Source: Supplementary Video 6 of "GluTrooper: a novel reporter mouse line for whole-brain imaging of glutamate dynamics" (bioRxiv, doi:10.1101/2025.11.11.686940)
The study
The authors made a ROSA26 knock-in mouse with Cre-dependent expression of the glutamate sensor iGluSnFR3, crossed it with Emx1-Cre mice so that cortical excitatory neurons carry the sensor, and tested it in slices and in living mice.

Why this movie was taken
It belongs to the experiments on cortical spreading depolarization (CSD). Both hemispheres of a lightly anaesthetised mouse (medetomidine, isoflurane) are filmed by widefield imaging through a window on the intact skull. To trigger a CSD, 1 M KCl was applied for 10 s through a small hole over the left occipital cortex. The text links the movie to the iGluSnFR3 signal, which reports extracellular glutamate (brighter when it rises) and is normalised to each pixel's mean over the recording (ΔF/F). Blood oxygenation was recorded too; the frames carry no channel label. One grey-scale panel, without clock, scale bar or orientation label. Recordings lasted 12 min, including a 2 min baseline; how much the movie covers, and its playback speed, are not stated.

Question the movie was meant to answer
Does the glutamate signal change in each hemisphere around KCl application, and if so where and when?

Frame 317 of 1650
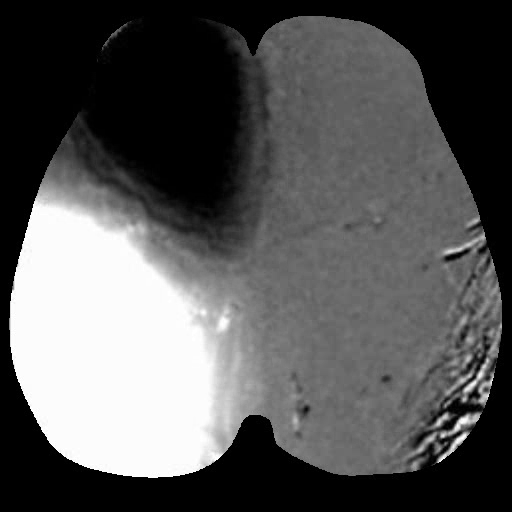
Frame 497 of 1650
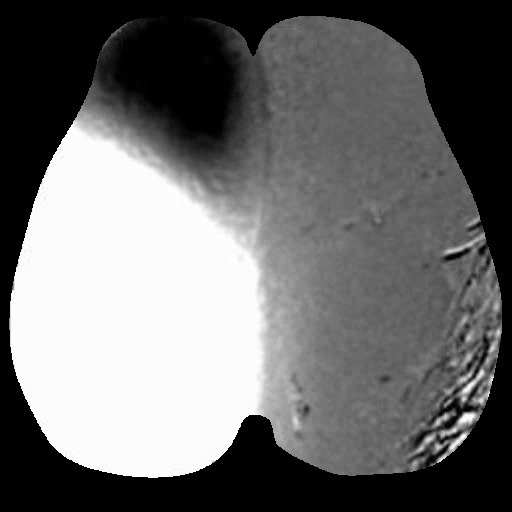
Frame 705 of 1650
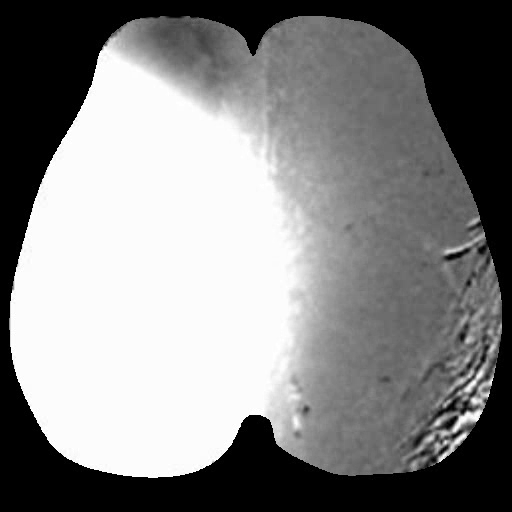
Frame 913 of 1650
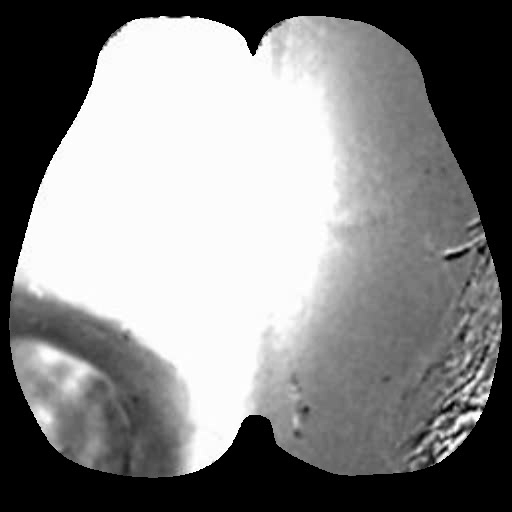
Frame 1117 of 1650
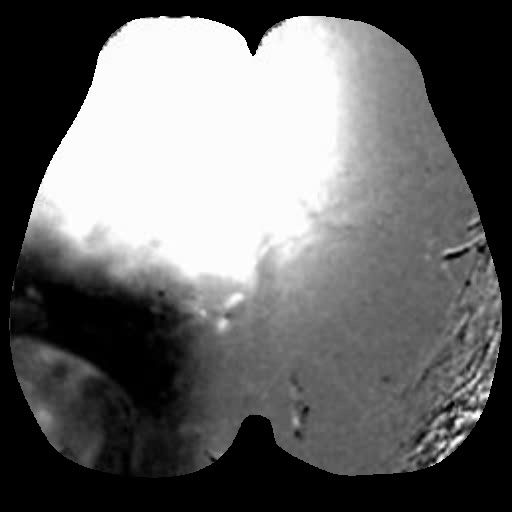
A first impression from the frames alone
The contralateral medial strip keeps brightening and widening long after the adjacent left cortex has saturated. Seen: left medial parietal cortex saturates by about 424–497, but the right strip beside it only begins to saturate around 613–705. It keeps widening to about 895–942, reaching roughly a third of the right hemisphere's width, and then retreats. Inference: if the strip is scattered light, it is an unclipped monitor of the saturated left signal. The left glutamate rise would then still be growing hundreds of frames after the front passed, so the peak would come late in the plateau. If unclipped left traces peak early, scatter cannot explain this lag, and a slower right-sided process is needed, such as callosal glutamate release, potassium spread or a blood change. Either outcome is informative. Scatter from the growing area of active left cortex could also contribute to the lag.

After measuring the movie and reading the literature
Late glow across the midline resembles scattered light
While a wave of glutamate crosses the left half of one mouse's cortex, a glow beside the midline on the untouched right side swells and fades nearly in place rather than spreading as one travelling wave, so it is probably light spilling over from the left, although it peaks later than the simple spill-over models tried here predict.

What could not be shown comes first. The movie clips the left signal, so no test here separates light leaking from the left from a delayed glutamate signal on the right. The scatter models that could be run failed on timing.

Spreading depolarization sweeps the left cortex from back to front. The first reader saw the right cortex beside the midline brighten later, widen to about a third of the hemisphere and retreat. The pixels of this one recording confirm it. At a parietal level the left medial pixel is clipped from frame 490 to 1156, its right mirror from 706 to 1096. The strip covers 28-41% of the right half-width in three rows, and frontally it widens until about frame 1080.

Is the widening movement? In 18 rows I measured how timing changes with distance from the midline. It is nearly flat in 7, reversed in 6 frontal rows and outward in 5, mostly caudal. The left front was detected in 18 of 18 rows, and an artificial delay was recovered. Far pixels thus drift toward a common middle time, as expected if they pool light from a wide left area; a single outward front would not do this. The profile falls smoothly with a decay length of 38-73 pixels, apart from one outlier. A profile growing through a display ceiling looks like an advancing edge. A published model with bead tests gives widefield photons a spread of 2.6-3.9 mm. Left light as the main component is therefore likely, but inferred.

The timing counts against the simplest version. The paper's unclipped left traces peak at about 0.3-0.5 of the comparable window, the right at 0.5-0.7 of the mirrored one. Warping those waveforms onto left pixels and blurring them put the right peak 69-232 frames early in 7 of 7 rows for kernels of 30-120 pixels, and early at every clip level tried with a 50-pixel kernel. The reader's refutation condition was not met.

This does not force a right-sided process. Light from the hidden left medial bank, reached later, improved the fit in 6 of 6 rows, but a plain delay of 90-120 frames did almost as well. The delay is seen; its cause is untested. A late left medial peak or small callosal release remains possible.

The paper partly contains this. It reports a modest right response, strongest frontally, and Fig. 5C and 5G show the right peak about 16-26 s late in six mice, without comment. Its Fig. 5B traces show the opposite order. Spill-over is not considered in the passages read.

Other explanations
1. Late left peak in this mouse, so plain surface scatter suffices (the first reader's reading). For: a peak at about 0.65 of the window cuts the error. Against: unclipped left traces in Fig. 5B, 5C and 6A rise fast and peak early; but medial left pixels are not plotted and Fig. 5B may be another mouse. About 25%.
2. True right glutamate release through callosal fibres. For: the residual delay, which a pure delay fits about as well as a hidden left source; right after left in group means. Against: smooth fall from the midline, and an end locked to the left wave. As main cause about 15%; as a minor part about 25%.
3. Potassium or a spreading front crossing the midline. For: positive lag in 5 of 18 rows, mostly caudal. Against: 13 of 18 rows flat or reversed, while the left front is detected in 18 of 18. About 4%.
4. Blood-volume/oxygen artefact. Against: Fig. 5M-N and the large positive signal. For: the CSD methods do not say whether Video 6 is haemodynamically corrected. As main cause about 6%.
5. Display ceiling only. It makes the strip look like a front, but unclipped far pixels brighten too, so it is not the whole story.

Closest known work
Nearest opened: PMC7647397 (Waters 2020, passages). Simulations and bead tests show 95% of widefield photons from a point fill 2.6 mm (surface) to 3.9 mm (1 mm deep), and skull scatters strongly. Same: mechanism and rough scale. Different: no CSD, no cross-midline signal, no timing. Left as new: only the unexplained delay of the right strip, in one movie.
PMC11675007 (passages): unilateral CSD in rats does not invade the other hemisphere but alters interhemispheric coupling; electrophysiology, no glutamate strip.
PMC10408042 (opened): no match for the glutamate sensor.
PMC10250197 and PMC7255799: abstract openings only.
No paper on a delayed medial contralateral glutamate strip during CSD was found in ten searches of open papers (36 and titles therein), which is a limited search.

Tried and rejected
One outward front on the right: 13 of 18 rows are flat or reversed; 5 of 18 go the other way and are reported. My first draft claimed no lag with distance from fewer rows; this is narrowed. Surface scatter with an early left peak: early in 7 of 7 rows; kernel 300 px worse. Free non-negative mix of left waveforms fits (rms 0.015-0.067) but needs sources about 200-300 px away and is too flexible to count. Medial-bank source: improves 6 of 6 rows but barely beats a pure delay, so it is not evidence for that cause. Waveforms were read by eye from figures. Speed in mm/min not measured (no scale or frame rate).

